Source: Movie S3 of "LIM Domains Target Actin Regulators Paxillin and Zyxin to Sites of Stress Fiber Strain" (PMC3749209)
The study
The authors film living mouse fibroblasts by spinning disk confocal microscopy and follow spontaneous, local strain events along actin stress fibers (contractile bundles of actin). They test how the LIM-domain adaptor proteins paxillin and zyxin behave at these sites, using cells that lack one or the other protein.

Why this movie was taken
It tests whether paxillin's behavior at strain sites depends on zyxin. The cells are fibroblasts from zyxin-null mice, unperturbed, on fibronectin-coated glass, expressing paxillin-GFP and Lifeact-mApple (a label for filamentous actin). The movie is a small grayscale crop showing two channels as strips, one above the other: the upper is labeled Paxillin, the lower Actin. The crop is presumably the same stretch of stress fiber in both strips, though this is not stated. Frames are 10 s apart; the printed clock runs from 00:00 to 08:20 (min:s). No scale bar is visible in the frames shown.

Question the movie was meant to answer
In cells without zyxin, how do the paxillin and actin signals along a stress fiber change over time, if at all, and where?

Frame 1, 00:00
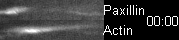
A stress fiber, a bundle of actin filaments crosslinked by α-actinin and pulled taut by myosin II, is anchored here to what is almost certainly a focal adhesion. In such adhesions, integrins grip the fibronectin outside the cell, and adaptor proteins such as paxillin help link them to actin and to signaling. The paxillin-GFP forms one dense, elongated plaque, and Lifeact-labeled actin is brightest just inward of it, then tapers along the fiber, as expected where a bundle joins its anchor (assuming the strips are aligned). Farther in, a fainter, thinner paxillin streak lies beside the main fiber and not on it. It follows a faint neighboring actin strand, so it may be a small adhesion or paxillin on a separate, thinner bundle.

Myosin pulling can overload a weak stretch, which then elongates and thins locally. In other fibroblast work, zyxin moves to such sites within seconds, brings in VASP and then α-actinin, and the actin is rebuilt over minutes (PMC11118565). These cells lack zyxin, so the experiment asks whether paxillin can still reach a strain site, and what becomes of the actin there.

For now the fiber looks continuous, with no obvious break, and paxillin inward of the plaque is near background apart from the streak. The gradual fading of actin could reflect fewer filaments or a fiber rising out of focus; one frame cannot show whether strain has begun.

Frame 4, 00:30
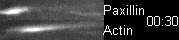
The focal adhesion is taking on paxillin while the dense actin next to it begins to extend inward, so the system is probably loading up and not at rest. Plaque paxillin rises by at least half between 00:00 and 00:30, with the largest relative gain at its inner end; display saturation means the true gain is larger. The streak on the neighboring strand does not brighten, which argues against focus or exposure. In other cells, stretching force raises paxillin in adhesions (PMC3711034), so rising myosin pull is a reasonable guess, although no force is measured here.

The dense actin just inward of the plaque reaches farther along the fiber by 00:20-00:30, while total actin signal in view stays nearly constant. This looks more like redistribution than net assembly: myosin may be drawing filaments inward, or the stretch nearest the anchor may be starting to lengthen. The actin remains continuous, and paxillin has not yet formed a segment on the fiber beyond the plaque, so no strain site is established.

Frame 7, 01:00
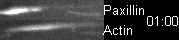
The stress fiber is probably yielding close to its anchor, and paxillin is gathering there even though zyxin is absent. Through 00:50 the actin only redistributes, spreading inward with its total nearly unchanged. Between 00:50 and 01:00 the densest stretch abruptly dims, and the total actin signal in view falls by roughly a seventh with no matching gain farther in. Lengthening under myosin tension would spread the same filaments thinner, but this drop suggests that filaments are also being lost or broken down.

The plaque goes on gaining paxillin until 00:50, when it holds nearly twice its starting signal. Beyond it, paxillin shows only a faint hint at 00:40-00:50, then forms a distinct segment at 01:00. If the strips align, this segment overlies the stretch losing most actin. The plaque's dense inner end stays put, so paxillin has probably joined from the cytoplasm, not slid inward with the adhesion. Opposite changes in the two labels argue against focus drift alone, though a growing adhesion could also add paxillin here.

The earlier inward spread of actin may have been early stretching. The fiber remains unbroken.

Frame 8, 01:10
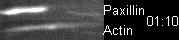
Paxillin is now loading rapidly onto the yielding stretch of stress fiber, so zyxin is not required for it to arrive. Within 10 s the new paxillin segment becomes nearly as bright as the plaque, merges with it and reaches slightly farther inward. The display saturates, so the amounts cannot be compared exactly.

Actin alongside this segment dims further, and its brightest remaining spot lies just beyond the segment's inner end, as expected if the fiber is lengthening and thinning where paxillin binds. Total actin signal falls again, so filament loss probably contributes.

Such speed suggests that a cytoplasmic pool of paxillin is binding sites newly exposed by strain; the plaque dims far too little to have supplied the segment. Paxillin's LIM domains alone can reach damaged stress fibers (PMC3711034), and in later work LIM domains of the zyxin and paxillin families bind tensed actin (PMC11118565), which could explain recruitment here. Adhesion growth seems less likely: at damaged stress fibers in rat fibroblasts, paxillin arrives but αV-integrin, talin and ILK do not (PMC3711034), although this movie has no integrin marker. The unchanged distal streak argues against a general focus or brightness shift. The fiber thins but does not break.

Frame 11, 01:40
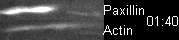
The stress fiber keeps lengthening next to its anchor, and paxillin fills the stretch as it opens. Actin beside the original plaque stays in place, while the denser actin farther in moves away from it until 01:30, leaving a dimmer but unbroken stretch between them. This separation shows real elongation, probably under myosin pull. Elongation is not the whole story: about 40% of the actin signal in view at 00:50 is gone by 01:40, probably more than inward movement alone could carry out of view, so the strained stretch is likely losing filaments as well.

The inner end of the paxillin segment advances in the same direction through 01:20 and 01:30, then changes little by 01:40, as does the denser actin. Extension may therefore be slowing, though one 10 s step cannot show that it has stopped. The plaque's outer part holds position and a slight waist separates it from the new segment, so the adhesion is not simply sliding inward.

Paxillin stays dense as its segment lengthens, suggesting continued binding as well as transport with the moving fiber; its total levels off by 01:30-01:40, although saturation hides part of what is added. Actin in the thinned stretch shows no recovery yet.

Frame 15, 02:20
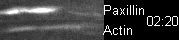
The stress fiber is still paying out slowly, but paxillin loading has passed its peak, reached at about 01:50. The dense actin farther in spreads inward until about 02:10, becoming longer and more even, then holds at 02:20. Extension of the actin therefore outlasted the slowdown I suggested at 01:40. Over the same period the inner end of the paxillin segment advances only slightly, so paxillin is no longer keeping pace with the actin ahead of it.

Paxillin thins progressively between the plaque and the segment from 02:00, leaving two dense bodies joined by a weaker bridge. This bridge lies over the still-dense actin beside the plaque, while the dimmest actin lies farther in, under the segment itself. The actin at the bridge is not thinning further, so dilution by continued stretching is a poor explanation. Unbinding where the filaments are less strained is the better guess. Bleaching is less likely, since the faint distal streak does not fade.

Actin under the segment remains dim but continuous, with no rebuilding. That fits the poor stress-fiber repair reported without zyxin in airway smooth muscle (PMC5344679), though this movie has no zyxin-containing cell for comparison.

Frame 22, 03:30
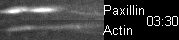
The stress fiber has largely stopped extending, and paxillin is slowly leaving the strained stretch. The inner end of the denser distal actin barely moves after 02:20, so the load now seems to be held without further yielding. With the length nearly fixed, stretching no longer readily explains the paxillin decline: the segment becomes slimmer and the bridge to the plaque narrows to a clear notch by about 03:00-03:30. Unbinding as tension on the filaments eases is therefore the better guess. This loss takes over a minute, whereas the main loading took 10-20 s, and about four fifths of the peak paxillin still remains.

Actin shows no visible rebuilding. The inner part of the stretch under the paxillin segment, and the actin just beyond it, lose roughly another quarter to a third of their signal, mostly by 03:00, while actin beside the plaque does not fade. That contrast argues against bleaching and for local filament loss, as might be expected without zyxin-dependent repair, though a small tilt out of focus could add to it. The fiber stays continuous and the plaque stays anchored.

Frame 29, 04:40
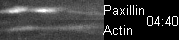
The stress fiber has settled into a slow phase: it bears load at its new length without visible further extension, while paxillin drains gradually from the strained stretch. The paxillin segment's dense core becomes slimmer and slightly dimmer by 04:20-04:40, and the gap to the plaque persists. More than three minutes after loading, much of the segment remains, so paxillin can stay at the site for minutes without zyxin.

The plaque also changes, so not all of this decline need be strain-specific unbinding. Its outer end fades and its densest part lies slightly farther inward, perhaps through uneven paxillin turnover or slow sliding under tension; some bleaching could contribute. This qualifies my earlier view that the plaque is simply fixed.

Actin beside the plaque remains dense and reaches slightly farther inward, but the strained stretch beyond it stays dim and continuous. Without clear refilling there, the fiber appears stabilized rather than repaired.

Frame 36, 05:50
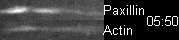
Paxillin is leaving the strained stretch while the adhesion keeps its own, which points to unbinding specific to that site. The segment fades steadily, losing about a third of its paxillin between 04:40 and 05:50, and its brightest core shrinks to a dimmer, more even streak in the same place. By about 05:20 only half of the peak paxillin is left. The plaque holds or slightly gains paxillin over the same minute, so bleaching or focus drift alone would not explain the difference; this weakens the general decline I allowed for at 04:40. The segment fades in place rather than sliding back, as expected if paxillin returns to the cytoplasm.

The stress fiber is also swinging sideways beyond its anchor. Farther in, it moves toward the faint neighboring strand and meets it by 05:40-05:50, so actin there looks broader and less sharply bundled. The two bundles may be coalescing under tension, or the slackened fiber may simply be drifting against its neighbor.

The strained stretch still shows no actin rebuilding, while actin beside the plaque holds up better. Paxillin may therefore be leaving because tension has eased, or because fewer strained filaments remain to bind; the movie cannot separate these. A faint actin connection still spans the site.

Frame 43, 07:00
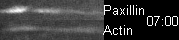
Paxillin keeps leaving the strained stretch, but only gradually. Its segment dims by about a fifth over the minute, with small frame-to-frame fluctuations and little movement of its ends, while the adhesion plaque remains dense. This again fits local unbinding to the cytoplasm. The segment is still well above background at 07:00, almost six minutes after loading. Some paxillin probably still finds binding sites here, either on filaments that remain under tension or through slow turnover of what bound earlier.

Farther in, the stress fiber and the strand it met now run as one better-defined bundle, and the faint paxillin streak lies much closer to it than at the start. The weak inner tail of the paxillin segment now runs almost into that streak. Coalescence could let the neighboring strand share the load, but nothing here measures force.

The fiber neither yields further nor breaks. Actin under the segment stays thin and dim but continuous, with no clear refilling, and actin farther in holds its level. Actin beside the plaque changes little. The site looks mechanically stable but unrepaired.

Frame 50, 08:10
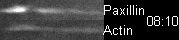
The strained stretch of stress fiber has reached a near-steady state, holding its new length without yielding further, breaking or visibly rebuilding. Paxillin still marks the site seven minutes after loading. Its segment is only slightly dimmer by 08:10, a loss barely beyond the flicker between frames. Its inner end stays in place, but the end facing the adhesion draws back a little, so the gap to the plaque widens. Paxillin may be leaving first where the filaments are least strained, next to the dense actin at the anchor.

The adhesion plaque stays dense and even looks a little more compact and brighter at its inner half, so it still anchors the fiber and is probably still exchanging paxillin.

Slow exchange at a few remaining binding sites, perhaps on filaments still under tension, could sustain the residual paxillin, but this movie does not measure turnover.

Actin under the segment remains thin, while actin farther in dims slightly. Bleaching or slow filament loss could explain this, but refilling is not apparent. So paxillin arrives and persists without zyxin, while actin recovery is absent over this period. That fits zyxin's known repair role, although showing that its absence is the cause requires zyxin-containing cells for comparison.

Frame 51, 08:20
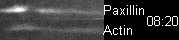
The strained stretch of stress fiber does not visibly change in this last 10 s: paxillin stays on it at about the same level, still separated from the dense adhesion plaque, and the fiber holds its length. Actin under the segment remains thin but can be faintly traced, so the connection has not visibly broken.

In this zyxin-null cell, then, paxillin reached the yielding stretch within tens of seconds and left over minutes, with a little over a quarter of its peak still there at the end. Actin thinned there as the fiber lengthened, probably with some loss of filaments, and never clearly recovered. Paxillin therefore does not need zyxin to find the site, probably because its own binding sites are exposed by strain, and its presence was not enough to visibly rebuild the actin here. One event cannot show how typical this is.

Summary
A stress fiber transmits myosin tension to the fibronectin substrate through a focal adhesion, marked here by a dense paxillin plaque. From 00:00 to 00:50 the plaque nearly doubled its paxillin and the dense actin beside it shifted inward, probably as load rose. At 01:00 that actin dimmed abruptly, and the denser actin farther in moved away from the adhesion until about 02:10, so the fiber yielded and lengthened near its anchor. About 40% of the actin signal in view was gone by 01:40, so filaments were probably lost as well. Paxillin appeared on the yielding stretch at 01:00, loaded heavily by 01:10 and peaked at about 01:50, most likely from the cytoplasm onto sites exposed by strain. Its segment separated from the plaque from about 02:00, halved by about 05:20, and kept a little over a quarter of its peak at 08:20. Actin stayed thin without clear recovery, and no complete break was visible. Beyond the site, the fiber swung sideways and merged with a neighboring strand by about 06:00-07:00. The adhesion kept its hold throughout. The fiber was apparently stabilized but not rebuilt, consistent with the repair role of zyxin known from other work (PMC11118565).

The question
In this zyxin-null cell, paxillin accumulates on the stress fiber just inward of the adhesion, where actin thins (assuming aligned strips). It is absent from that stretch at 00:00, distinct at 01:00, near the plaque's brightness at 01:10, a separate segment at 03:30, and weaker at 05:50 and 08:20. Actin there drops from 01:00, the denser actin shifts inward by 02:10, and the strained stretch keeps losing actin slowly afterward while actin beside the plaque holds nearly steady, so bleaching is not the main cause. The movie clearly shows that paxillin can reach such a site without zyxin. It answers only partly whether zyxin alters the amount, timing or actin repair, because the display saturates and this is one event. In the study's Movie S2, where zyxin is present, a paxillin flash halves in about 2.3 min and returns to baseline, against about 3.5 min here, but single events cannot establish a difference. In Movie S6, in cells lacking zyxin and depleted of paxillin, the fiber keeps parting until about 06:00, which is compatible with paxillin helping to hold this one.

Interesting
1. The fiber yielded where actin was densest, not in its fainter distal part, and only after the adhesion had loaded paxillin for 50 s. Adhesion loading may forecast a strain event, and filament amount may matter less than crosslinking or local myosin load. Confidence is moderate for the order and low for the cause, from one event. Unsaturated imaging of paxillin, α-actinin and myosin with traction force before many events would test this.

2. The paxillin segment loses its adhesion-facing end first: that end recedes by about a third of the segment's length between 03:00 and 08:20, while the inner end stays put or creeps inward. Actin beside the plaque is denser, so filaments there may be less strained and release paxillin sooner. Confidence is moderate for the retreat and low for the cause. Kymographs with fiducial marks on actin, plus photobleaching of paxillin, could separate unbinding from drift.

3. The far part of the fiber swings toward a thin neighboring strand that carries its own paxillin streak, and the two merge as the strained stretch weakens. The neighbor may take over load, which would help explain why the damaged fiber does not break. Confidence is high for the convergence and low for load sharing. Laser cuts of the neighboring strand, scored by whether the strained stretch then reopens, would test it.

